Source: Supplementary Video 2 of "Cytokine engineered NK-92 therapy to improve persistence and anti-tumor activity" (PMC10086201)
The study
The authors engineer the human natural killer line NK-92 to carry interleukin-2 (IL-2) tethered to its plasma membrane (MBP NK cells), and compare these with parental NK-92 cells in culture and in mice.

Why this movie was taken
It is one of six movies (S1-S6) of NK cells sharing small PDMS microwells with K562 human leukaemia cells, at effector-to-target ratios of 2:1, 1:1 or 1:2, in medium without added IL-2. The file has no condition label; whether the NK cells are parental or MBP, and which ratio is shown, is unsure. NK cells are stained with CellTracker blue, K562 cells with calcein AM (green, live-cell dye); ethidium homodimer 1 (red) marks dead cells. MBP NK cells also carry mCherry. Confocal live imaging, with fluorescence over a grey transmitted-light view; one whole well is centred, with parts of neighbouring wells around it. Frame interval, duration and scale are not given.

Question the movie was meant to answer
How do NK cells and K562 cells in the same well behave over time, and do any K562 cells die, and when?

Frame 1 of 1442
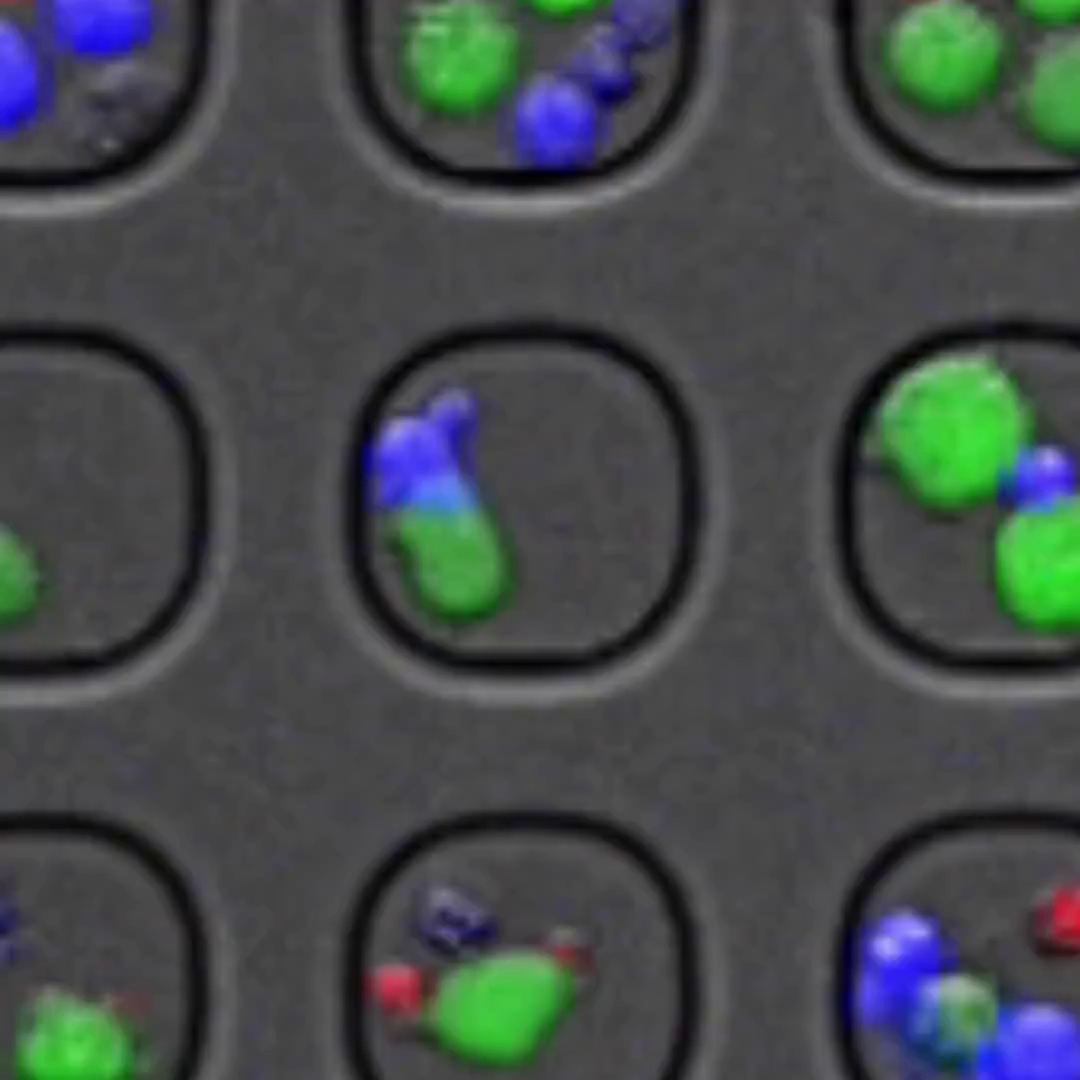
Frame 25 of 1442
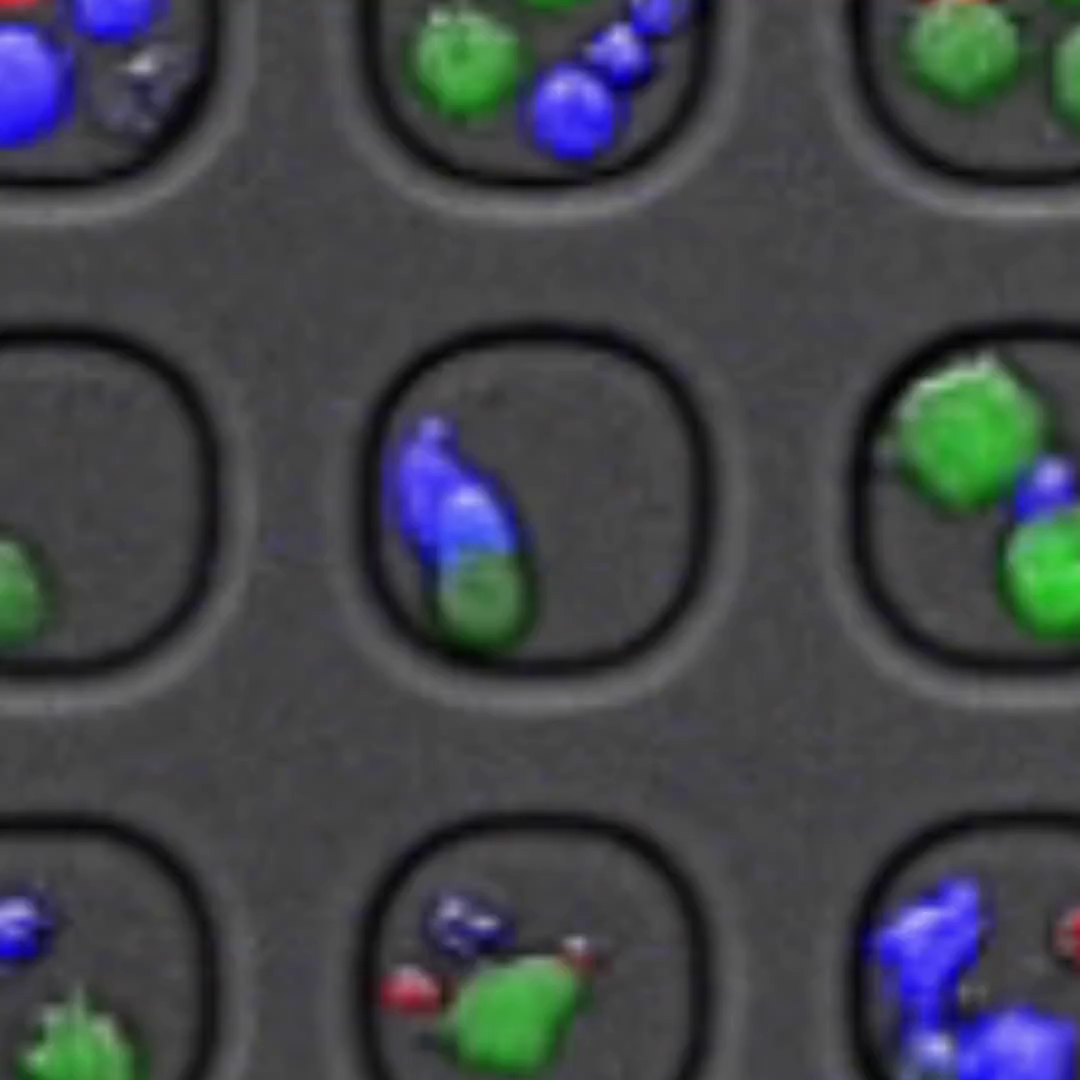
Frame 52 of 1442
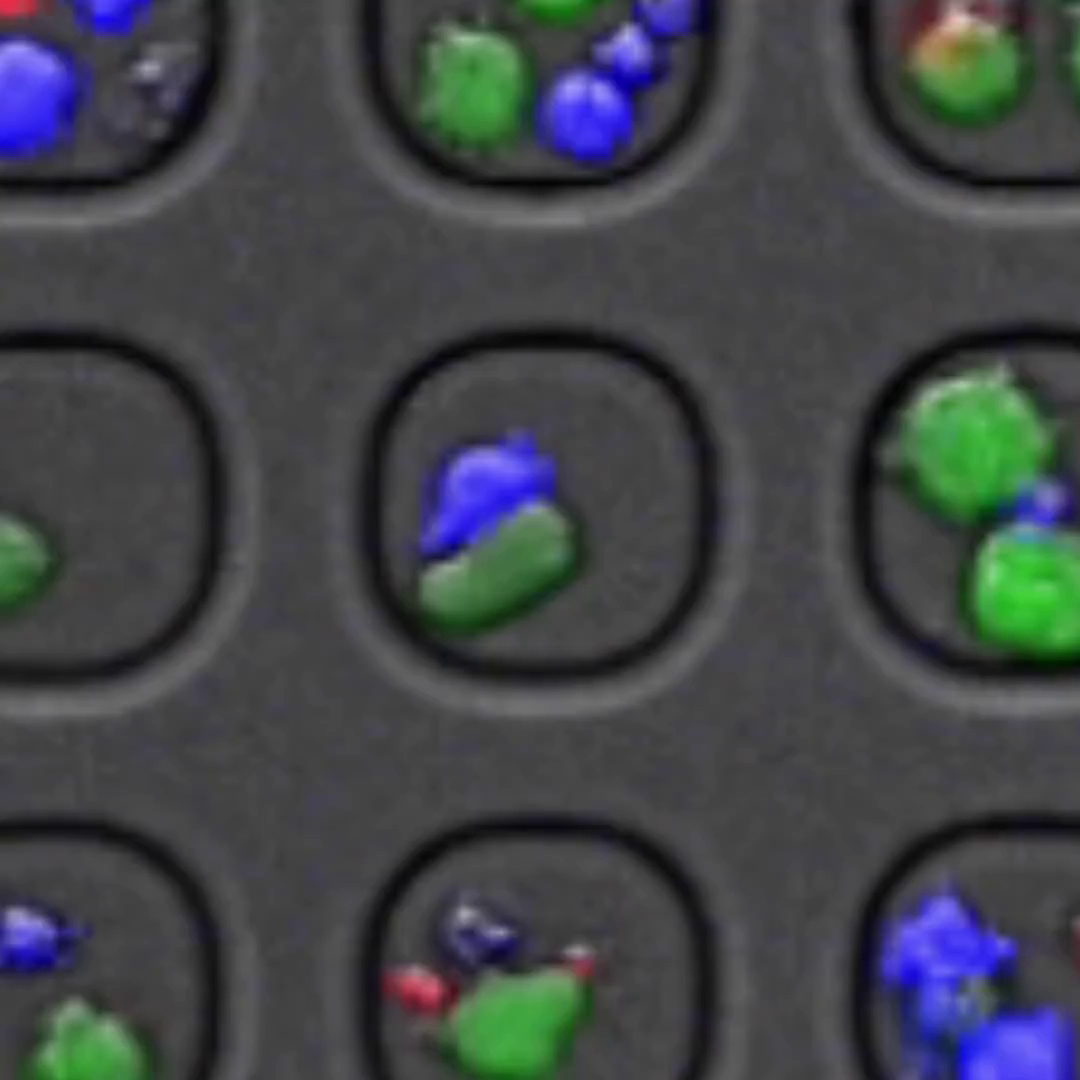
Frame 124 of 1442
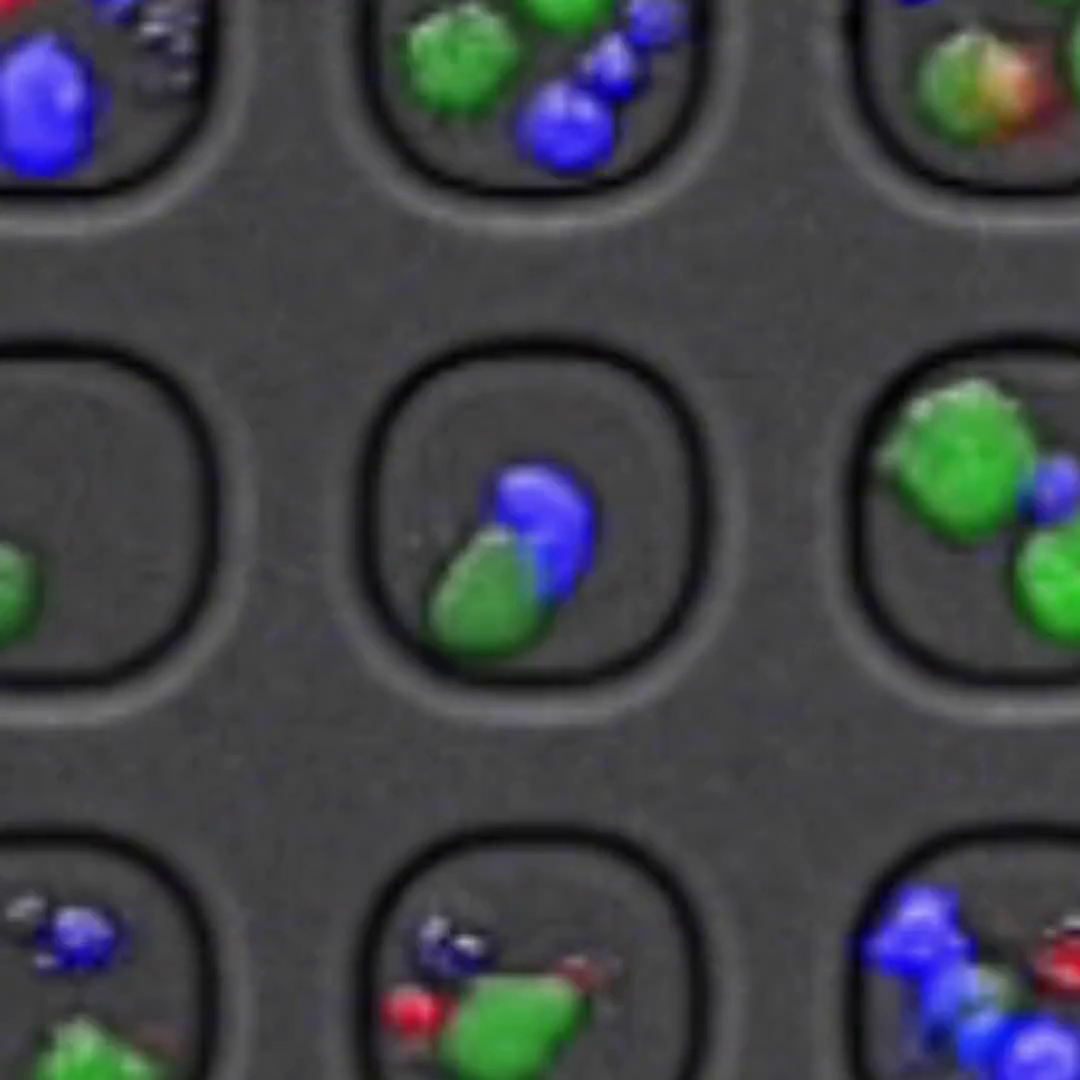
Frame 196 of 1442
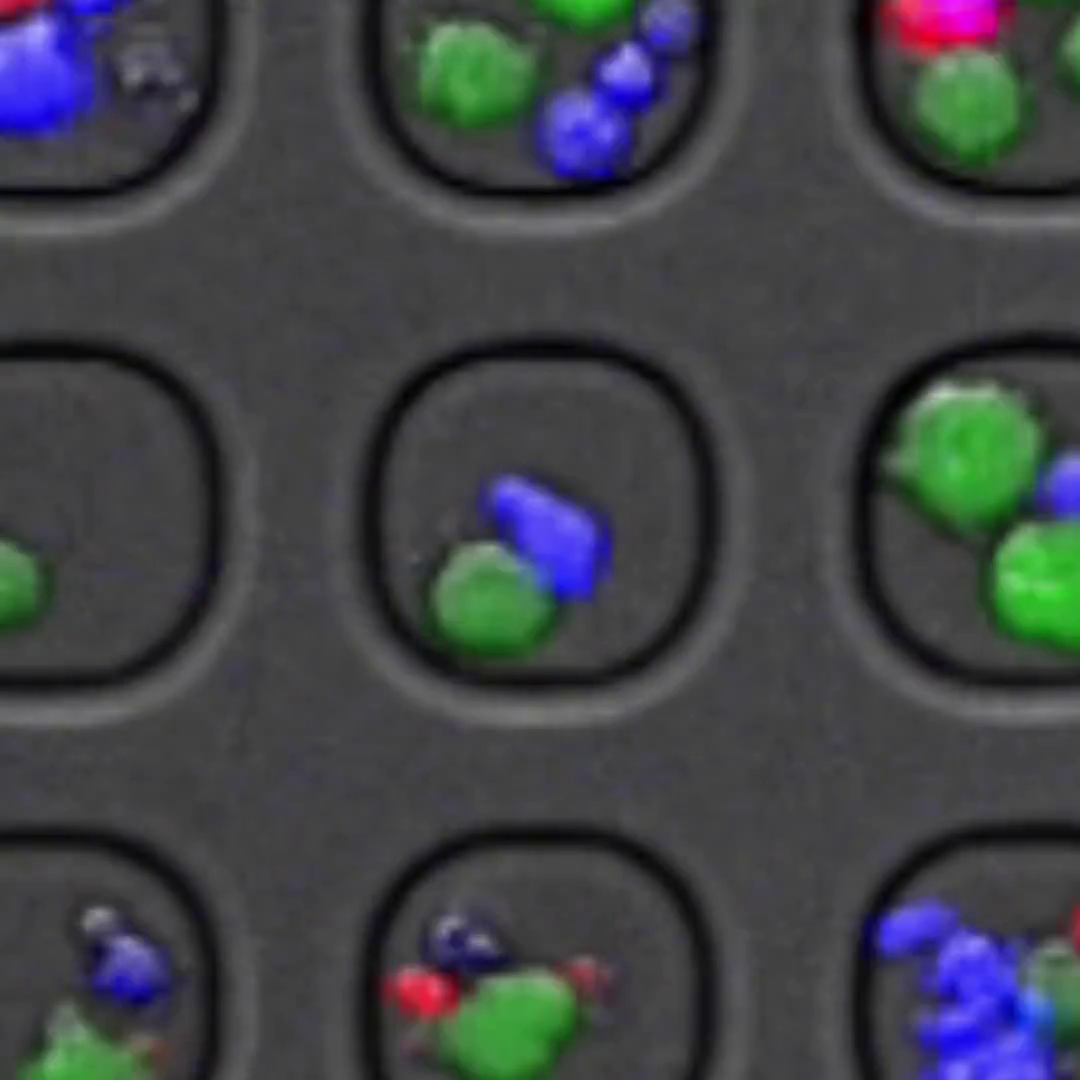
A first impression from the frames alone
Broad, mobile contact gives way to a lasting narrow tether, and the target survives. The frames show two contact regimes. Up to about 575 the NK cell mostly holds the K562 cell through broad contacts along its flank or ends. From about 616, and in almost every image after 781, it touches only through a narrow foot or stalk while the body forks, stretches and rounds up beyond it. The K562 cell keeps calcein and excludes ethidium throughout. Known from other work: failed cytotoxic contacts can be prolonged, and activated NK cells can crawl on targets for long periods. My inference is that the NK cell neither kills nor completes detachment, and goes from synapse-like spreading to a tethered, exploratory state. The background describes live and dead endpoints, but not an intermediate state in which an NK cell is still attached yet no longer spread.

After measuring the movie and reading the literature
Killer cell stays narrowly attached to surviving target
One unmodified NK-92 cell (1 of 1 in this well) presses broadly against a leukaemia cell for about 75 minutes, then is seen mostly on a thin foot for about another 100 minutes while the target survives, which resembles the 'attachment' phase already described for NK cells ending a contact.

An NK cell that meets a target usually flattens against it, and later either detaches or stays attached while regaining a crawling shape. The first reader thought the attached-but-no-longer-spread condition might be an undescribed intermediate state.

Limits first: this is one NK cell. There is no z-stack and no marker of synapse or uropod, and the NK cell's blue dye collapses between about frames 640 and 740, close to the switch. Dye-free masks showed no narrowing, but their overlays filled halos or caught the well wall and they missed stalks that are obvious by eye, so they count neither way.

The observation itself holds. The file contains 60 distinct images. Half-maximum contact width, normalised to its own peak, is at least 70 px in 23 of 24 early images and below 60 px in 34 of 35 late ones, with the best single change point at 619. In 9 of the 35 the foot is at noise level, so brief detachment is possible; of the other 26, 25 are narrow. Thin stalks are plain in transmitted light. The late contact stays mostly on one side, but its mean angular step is not smaller, so loss of contact mobility is only weakly supported. The target keeps calcein, declining no faster than neighbours, and shows no ethidium where dead material in the same frames does.

Across five other movies, one (S1, parental) shows narrow stalks on a live K562 cell, and none shows the clean broad-to-narrow switch. S3 shows intermittent protrusive contacts. In the three MBP movies the central targets die and no lasting tether to a live cell is seen. This was judged by eye, and no parental-versus-MBP difference is claimed.

The source paper prints this well in Figure 5A row 2 as parental NK-92, 00:00 to 03:00. Matching panels gives about 3 min per image: about 75 min spread, then about 100 min tethered until the movie ends. The paper counts lysis; contact phases were not found in its text or supplement.

The literature names this. PMC3945532 separates conjugation (flattened) from attachment (still attached, visibly seeking to migrate away), with means of 65 and 110 min for activated NK cells, and describes an example. This cell resembles both phases and durations, in a different cell pair. Whether the foot is a uropod, whether the cell seeks to leave, and why the target survives are untested. What remains is a clear single-cell illustration of a known phase, not a new state.

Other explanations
(a) Display or dye artefact, about 10% as main cause. For: blue falls during frames 640-740, only 2 narrow images precede it, and the dye-free mask shows no change. Against: thin stalks are plain in transmitted light (1057, 1276, 1348, 1399), the width measure is normalised to its own peak, and NK cells in other wells and movies grey without this switch.
(b) NK cell rises out of the focal plane and broad contact persists above it, about 6%. For: bright round images (1153, 1423) and the overlap at 229; 9 late images have no ring signal. Against: long flat stalks lie in plane in several images. No z-stack.
(c) NK cell damage or exhaustion, about 4% as sole cause. For: loss of dye and of apparent area. Against: it reshapes at nearly every 3-min image, and no ethidium is visible in it.
(d) An 'exploratory' state distinct from attachment phase: nothing measured separates the two.

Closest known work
Nearest: PMC3945532 (opened at passages), a microwell study of resting and IL-2-activated human NK cells. Same: flattened conjugation followed by attachment with migratory morphology; means 65 and 110 min when activated; Figure 6B caption describes an NK cell attached for almost an hour after regaining migratory shape; killing and non-killing contacts scored. Differs: primary NK cells, 293T targets, detachment seen. Left as new: only a single NK-92/K562 example in medium without added IL-2, with dye loss at the same time.
PMC8008054 (opened at passages): detachment as a distinct step, and failure to detach prolongs contact (cited there). Differs: antibody-driven killing contacts.
PMC2980494 (opened at passages): only about 40% of contacting NK cells display cytotoxicity; no tether in the passages read.
PMC5562680 (opened at passages): NK-92MI in microwells; warns of frequent z-movement.
PMC3464457 (opened at passages): nothing on attachment found.

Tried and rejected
First mask with no working well boundary removed nearly every NK pixel. Combined blue-or-bright masks showed narrowing (e.g. 165 to 44 px at 20 px) but included the K562 rim and depended on dye. Red-channel masks showed no narrowing (arc 142 to 188 px, p = 0.14; 244 to 226 px at 19 px, p = 0.58), and a check even gave a larger late area (12,859 to 20,407 px); overlays show they caught the well wall or halo and failed on obvious stalks, so they are reported but not used. The apparent NK area loss in checks is dye-dependent and not claimed. A well-interior script crashed. Searches on uropod tethers in NK-92 and on failed detachment listed no closer case than PMC3945532.

